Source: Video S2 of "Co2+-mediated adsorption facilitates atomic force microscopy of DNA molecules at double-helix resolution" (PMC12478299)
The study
DNA and mica are both negatively charged, so divalent cations are used to attach DNA to mica. The authors compare cobalt (Co2+) with the commonly used nickel (Ni2+) as the bridging ion, at several concentrations.

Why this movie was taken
It is part of a series in which the ion type or concentration is varied. Linear 496 base pair DNA, amplified by PCR from lambda DNA, was adsorbed on cleaved mica and imaged in buffer (12.5 mM NaCl, 12.5 mM HEPES, pH 7.4) at room temperature by high-speed AFM. If this is Video S2, the ion is 0.5 mM Co2+; no label in the frames confirms this. There is no fluorescence: colour shows height, dark low and pale high, on a bar from -0.5 to 1.5 (unit not printed, presumably nm). Scanning at 300 lines per s with 512 lines gives about 1.7 s per image. Frames were flattened and drift-aligned. The clock reads 1.71 s in the first frame and 169.00 s in the last; the file may join several recordings, so the clock may restart. Scale bar 60 nm.

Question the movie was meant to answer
How do DNA molecules on the mica behave over time under this ion condition?

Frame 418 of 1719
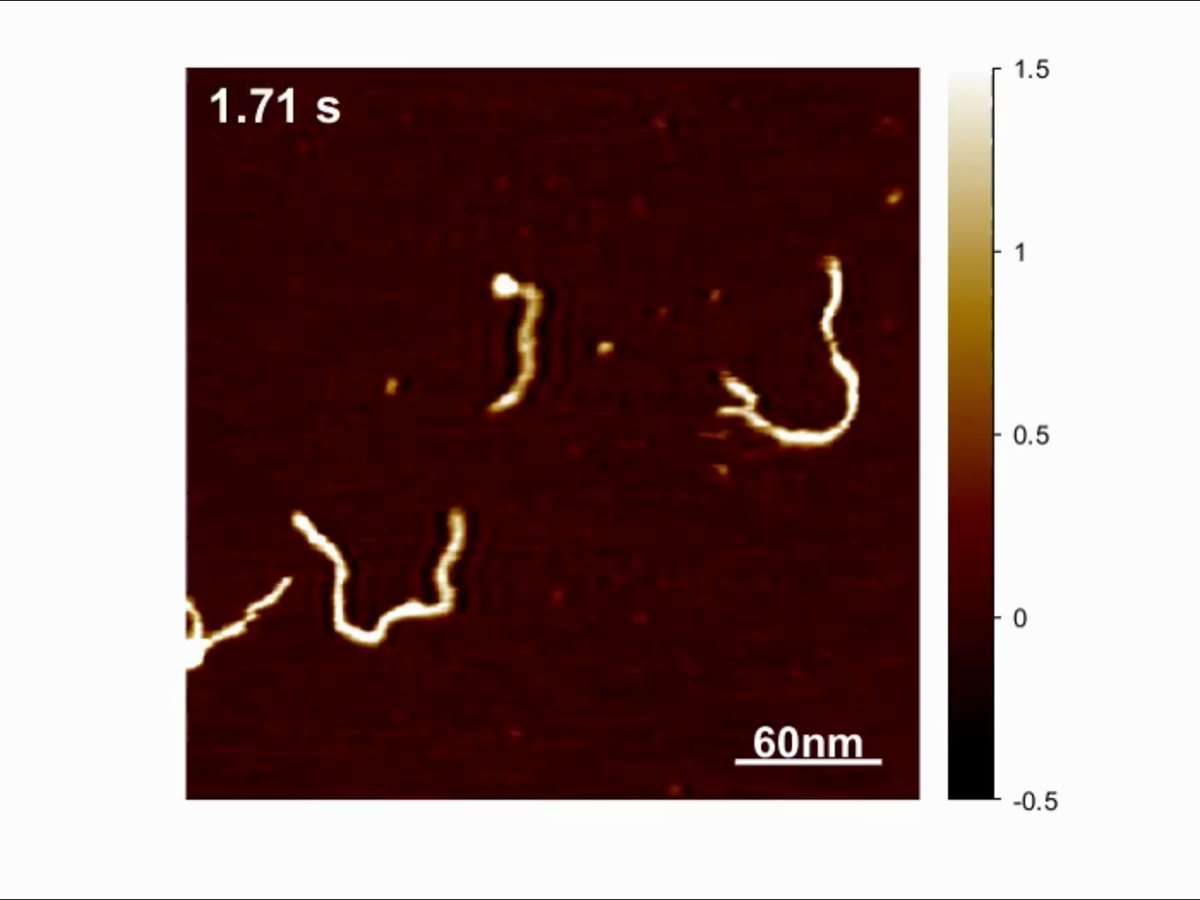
Linear double-stranded DNA lies on mica in buffer, held by a balance of charges: the phosphate backbone and the mica are both negative, so divalent cations (possibly 0.5 mM Co2+ here, though no label confirms it) must bridge them. Bridges probably form and break continually, and their number and strength should decide whether a molecule is pinned, wriggles in place, slides or detaches. The movie probes that balance at about 1.7 s per image, too slow to follow fast thermal motion of free segments.

At this first time point the DNA is held well enough to image, but not equally along its length. The molecule with several bends has a continuous, sharp contour of roughly 140 nm, somewhat short of the 169 nm expected for 496 bp B-form DNA, so most of it stayed put during the scan. The hook-shaped molecule has one end split into prongs and detached streaks along the scan lines, most simply a loosely held end moving between line passes; strand separation is less likely. A third molecule spans only about 65 nm and ends in a tall knob, perhaps compacted DNA, a fragment or an attached particle. A fourth is cut off by the field's edge. One image cannot show whether any of them is permanently fixed.

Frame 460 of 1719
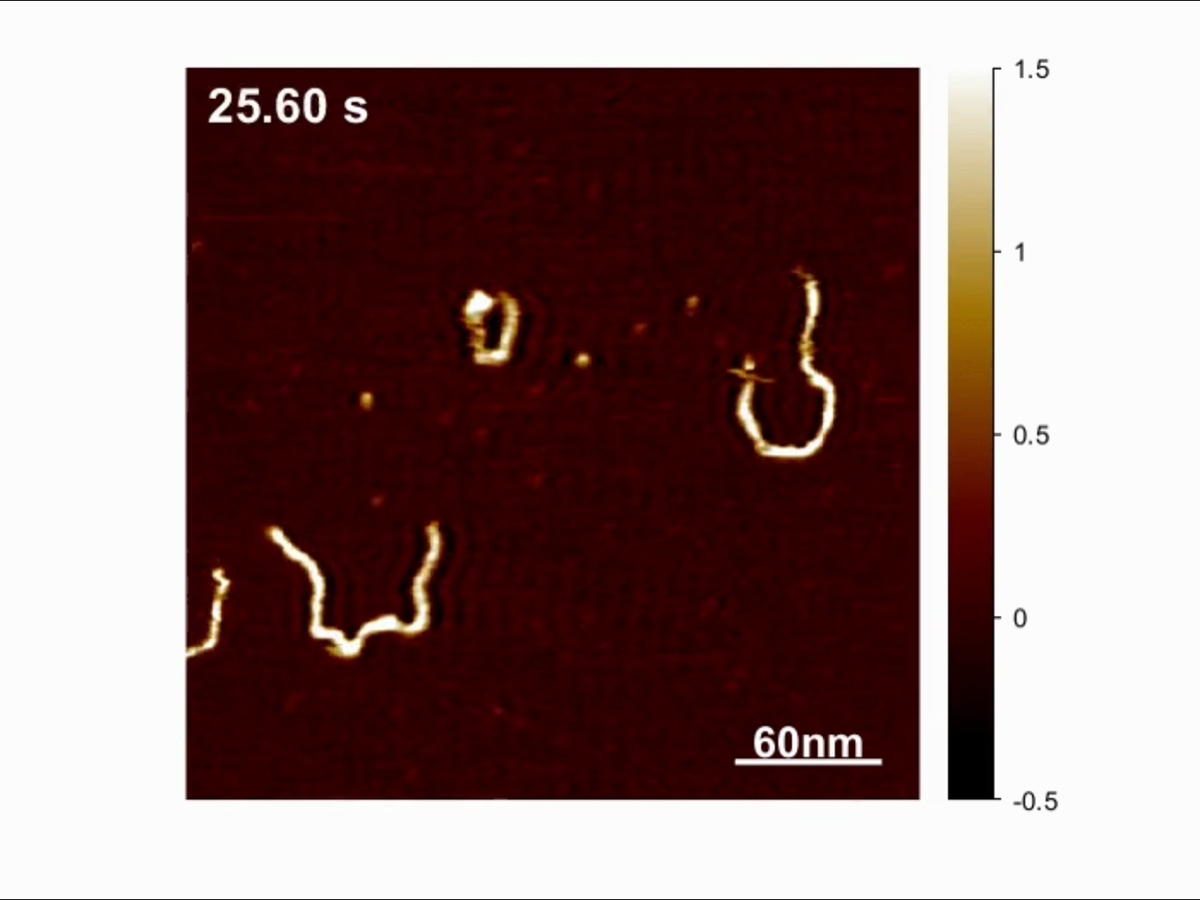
The DNA stays attached to the mica while its weakly held segments let go and re-adhere, so mobility differs along each molecule. The molecule with several bends keeps its course for about 24 s, apart from a sharper kink at its lowest bend. The hook's free end curls inward, swings out at 17 s and curls back, reappearing as a single duplex between blurred moments, which supports a loose end over strand separation. The edge molecule's tip also swings back and forth. All the DNA shifts about 10 nm together with the small particles, so this is residual drift, not sliding.

The knobbed molecule changes most: its lower half breaks up at 14–17 s, probably moving during scanning, and by 22 s has folded back to the knob, a shape still present at 25.6 s. The loop's contour is roughly 60 nm, so refolding explains it better than loss. Such tight bending is costly for duplex DNA; ion bridges or contact with the knob may hold it, and tip forces may have helped.

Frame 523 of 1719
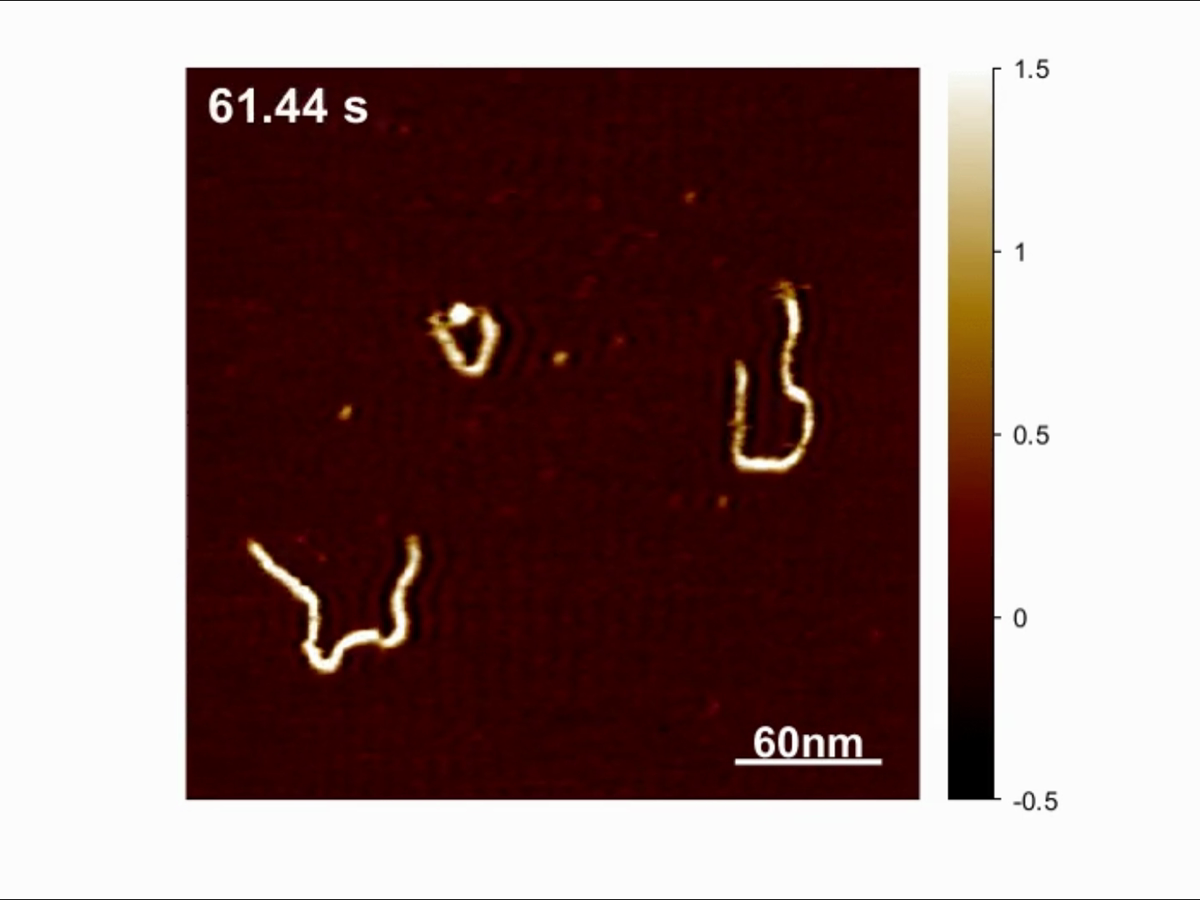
The DNA remains adsorbed on the mica, but its mobile segments keep finding new positions around better-held stretches. The hook's free arm is most active: curled inward and partly blurred at 32–37 s, it straightens by 43 s, breaks into pieces at 48 s, swings outward at 49–55 s, breaks up again at 56 s and then lies alongside the stem from 58 s. The hook's base largely stays put, so the arm pivots rather than the whole molecule sliding. Its roughly 40 nm length is close to duplex DNA's persistence length (about 50 nm), which fits its rod-like swing.

The hold is also transient elsewhere. The hook's opposite side blurs at 43–46 s, and the several-bend molecule's left limb loosens at 46–58 s, then reappears sharp with a deeper lower bend; these sites probably unbind and rebind, perhaps helped by the tip. The knobbed loop is scrambled for one scan at 38 s, and at 53 s its free end swings right away from the knob, opening the loop, before it is back beside the knob at 55 s; that contact is therefore reversible. The edge molecule leaves view through drift and probably its own motion; detachment cannot be judged.

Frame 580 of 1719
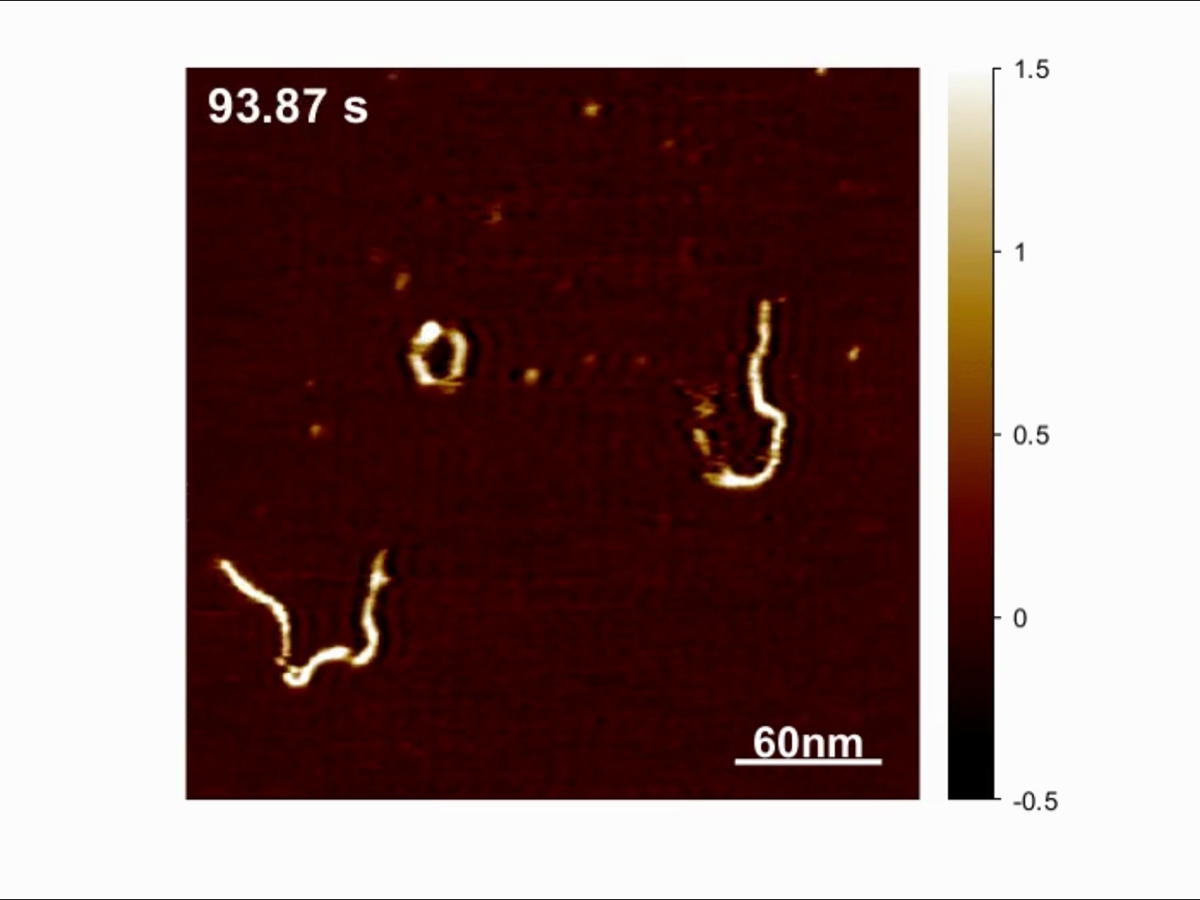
The DNA stays adsorbed overall, but the hook's grip on the mica weakens at its mobile end. Its arm lies beside the stem but already breaks up at 65–70 s. It is straight again at 72–75 s, blurs at 77 s, then reappears tilted at 84 s with a gap at the corner joining it to the base. By 94 s only scattered pieces of the arm are caught, while the stem and rounded bend are sharp; the bend itself had turned jagged at 82 and 87 s and recovered. The corner that had served as a hinge is therefore not a permanent anchor; bridges there probably broke, leaving a longer free segment that moves faster between line passes. Cutting is less likely, since the arm was partly recaptured after earlier blurs, but cannot be excluded yet.

The knobbed loop's free end swings clear of the knob again at 82–85 s and is back by 94 s. The several-bend molecule keeps its course, although its right tip frays at 89 s and its lower bend at 94 s, showing local release within a largely held molecule.

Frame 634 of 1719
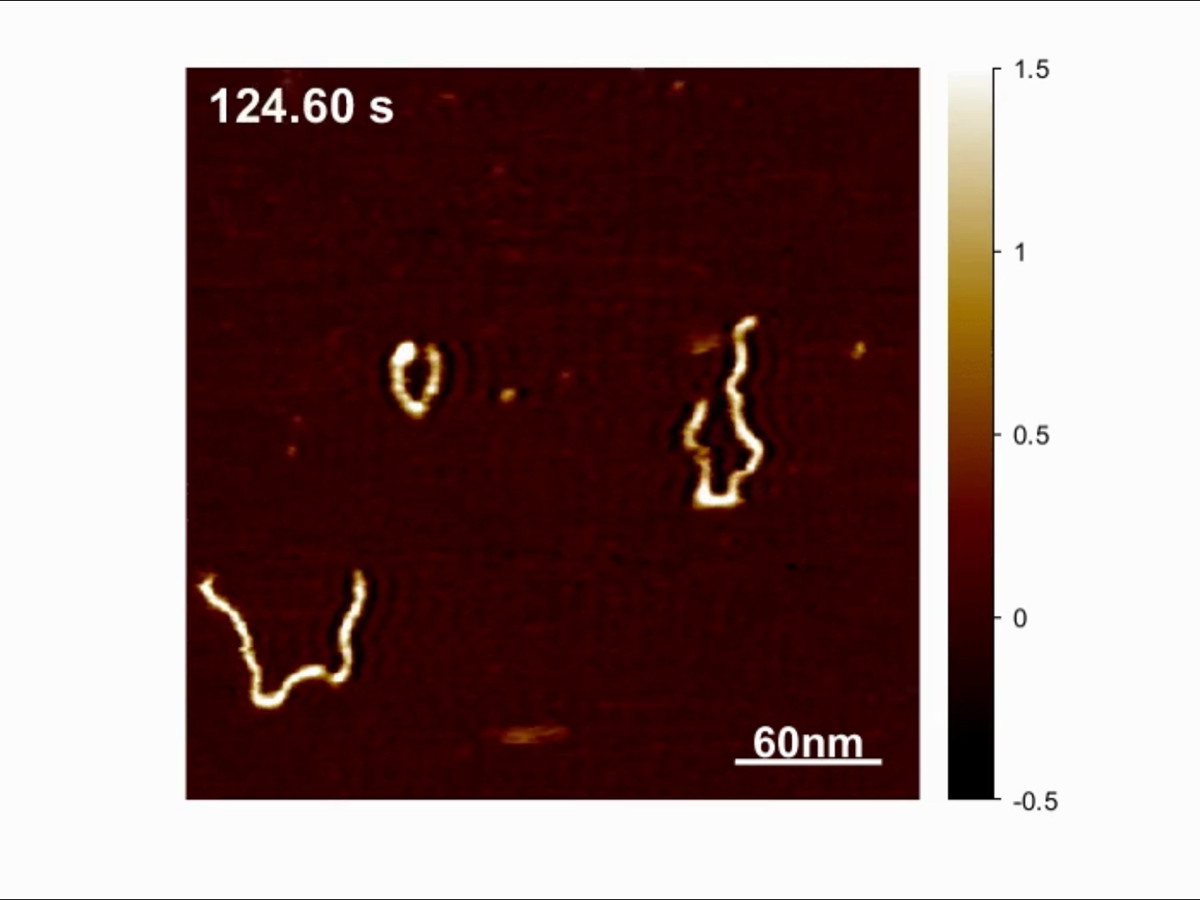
The hook's DNA is still one connected molecule. Its arm, only scattered pieces at 94 s, is back as a continuous strand joined to the base at 99 s, breaks up at 104 s, returns at 109 s, blurs at 114 s and bows outward at 119 s. This recapture argues against the cutting left open earlier, and suggests repeated loss and re-formation of ion bridges.

Mobility also reaches the better-held part. By 125 s the base has narrowed from about 30 to under 20 nm, and the stem has become wavier with a bent tip, so even those contacts can rearrange.

The several-bend molecule's left limb breaks up at 109–114 s and then settles straighter, its elbow displaced roughly 6 nm beyond the shared drift. Its central arch and right bend barely change. The release probably let duplex stiffness relax the curve before bridges re-formed, though the tip may have helped. The knobbed loop blurs at 104 and 114 s but recovers each time, so its compact fold persists despite unstable contacts.

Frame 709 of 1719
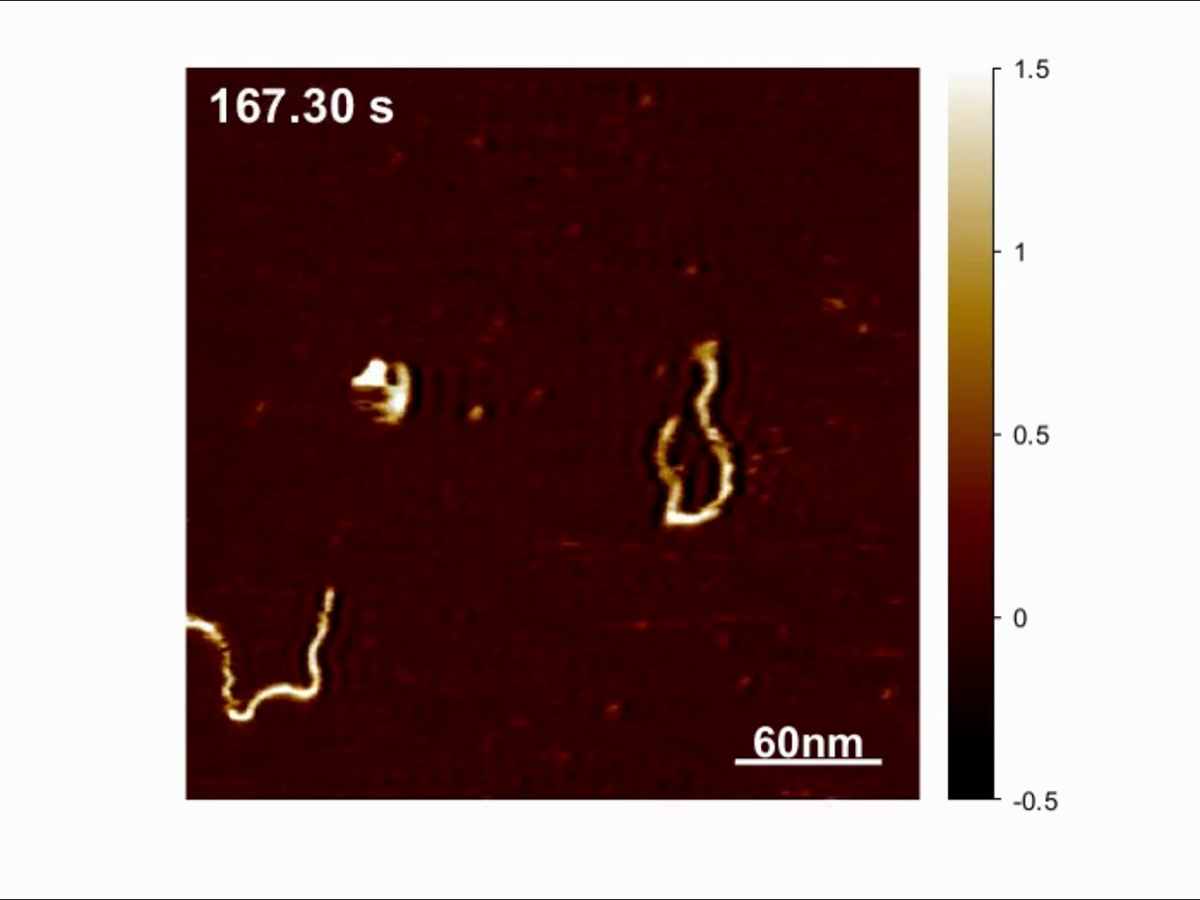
The DNA remains adsorbed, but the knobbed molecule's compact fold loses its hold in stages. The loop closes up for one scan at 137 s and collapses to a forked remnant at 148 s, recovering by the next scan each time; its lower side is open at 154–157 s and whole again at 160 s. From 162 to 167 s it is collapsed or streaked in four scans running, the longest disruption so far. The knob itself follows only the shared drift of about 15 nm, so it probably remains the anchor while the strand moves during scanning. Whether it is unfolding or will recover is not yet clear.

The hook's base stays narrow, mostly about 20 nm wide against about 26 nm earlier, so that rearrangement is lasting, although its boxy kinks had relaxed into a rounder curve by 131 s. The bend between stem and base blurs at 138 s, then the arm straightens, breaks up at 148 s and again around 160 s, and bows out once more, while the stem's tip repeatedly frays. The base's sharp corner persists, so release and rebinding are mostly local.

The several-bend molecule's left limb, straighter earlier, breaks up at 130 and 137 s and regains a sharp shoulder, so that straightening was reversible. Its outer end leaves view mainly through drift.

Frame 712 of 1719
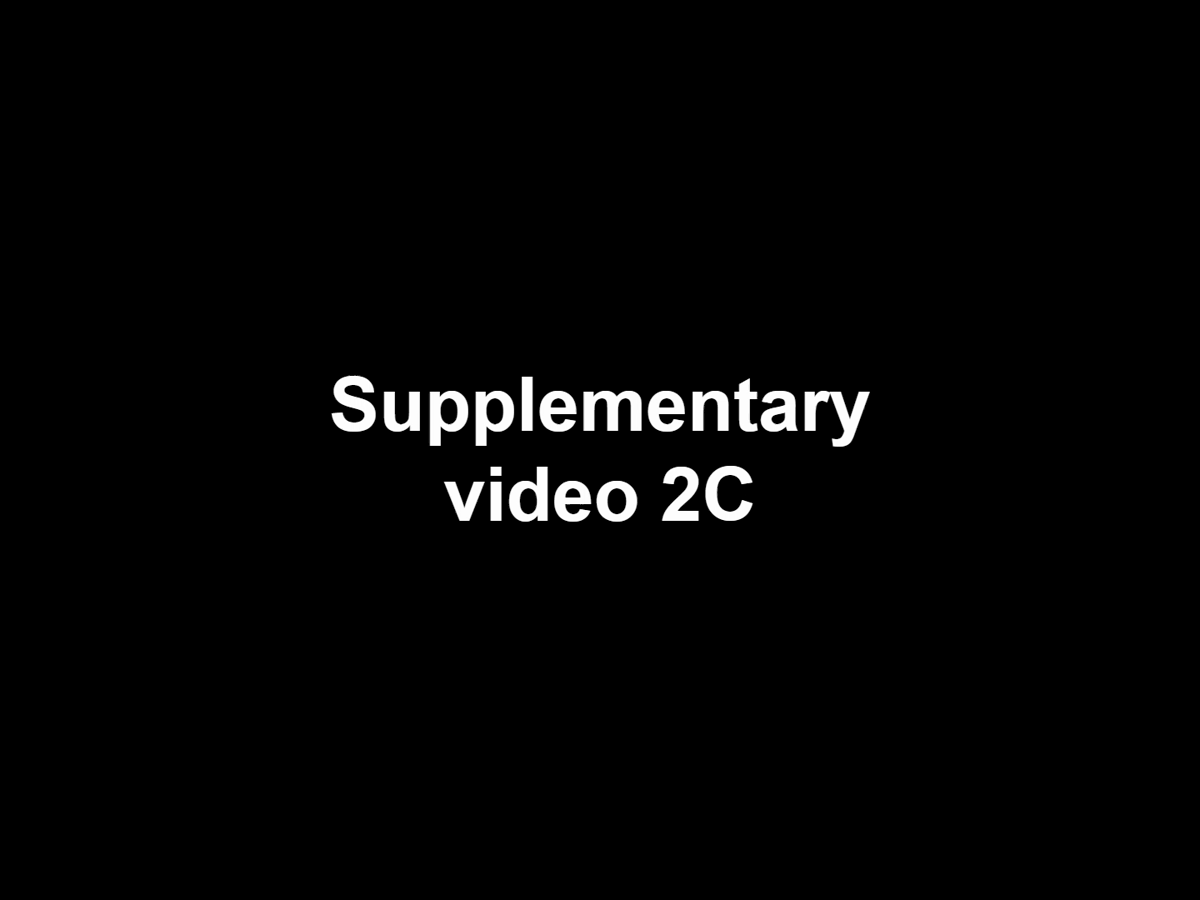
No DNA behaviour can be read here: the recording stops about 167 s in and a title card, "Supplementary video 2C", replaces it, so the molecules have not detached. The card confirms that this file is Video S2, which makes 0.5 mM Co2+ the likely bridging ion, although it does not name the ion or say whether 2C is a replicate.

The recording leaves the knobbed molecule's fate open. Its loop was disrupted in each of the last four scans, longer than its earlier collapses, which recovered within a scan, so it may have been unfolding or only mobile for longer. For the others, the last view supports DNA held by many weak, renewable contacts: the hook and the several-bend molecule are still adsorbed and largely continuous after repeated local release and rebinding. Molecules in 2C should be treated as a new sample of behaviour unless their shapes and surroundings match; if the same pattern recurs, it is less likely to be peculiar to these few molecules.

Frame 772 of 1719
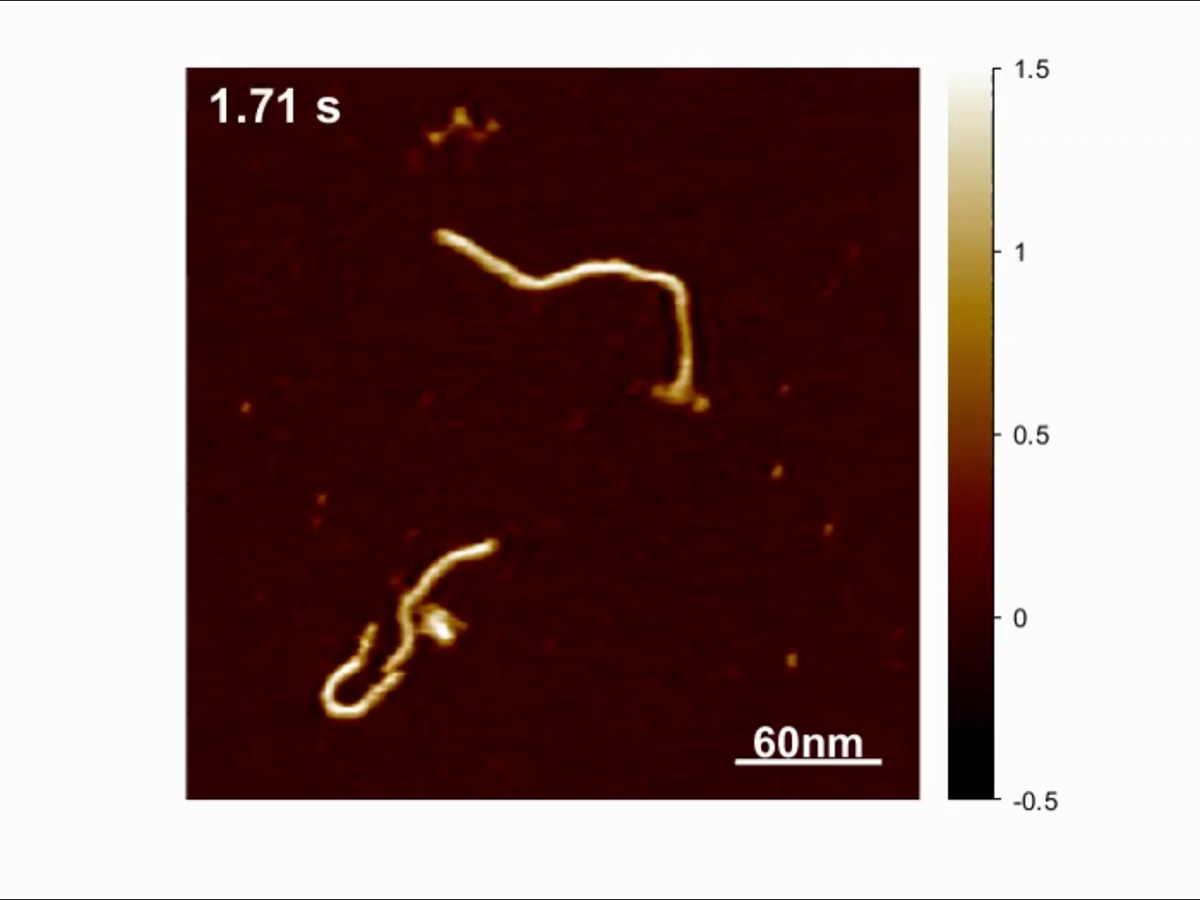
The DNA in this recording is a new sample: the clock restarts at 1.71 s, and neither the molecules nor the nearby particles match the previous field. The ions again hold most of each duplex while ends and short stretches stay loose. The upper molecule has a sharp contour of roughly 145 nm through its shallow bends and near-right-angle corner, but its lower end spreads into a low, ragged foot, probably because that end moves between line passes.

The lower molecule, also roughly 145 nm if its broken stretch is continuous, folds back in a hairpin about 20 nm wide. Such a bend should cost several kT, so surface bridges probably help hold it. The hairpin's curve is sharp, yet the side joining it to the stem is jagged and its short free arm fades toward the tip, suggesting local mobility rather than a cut. A tall body beside the stem could be a bound particle or compacted DNA. One image cannot show how long these contacts last.

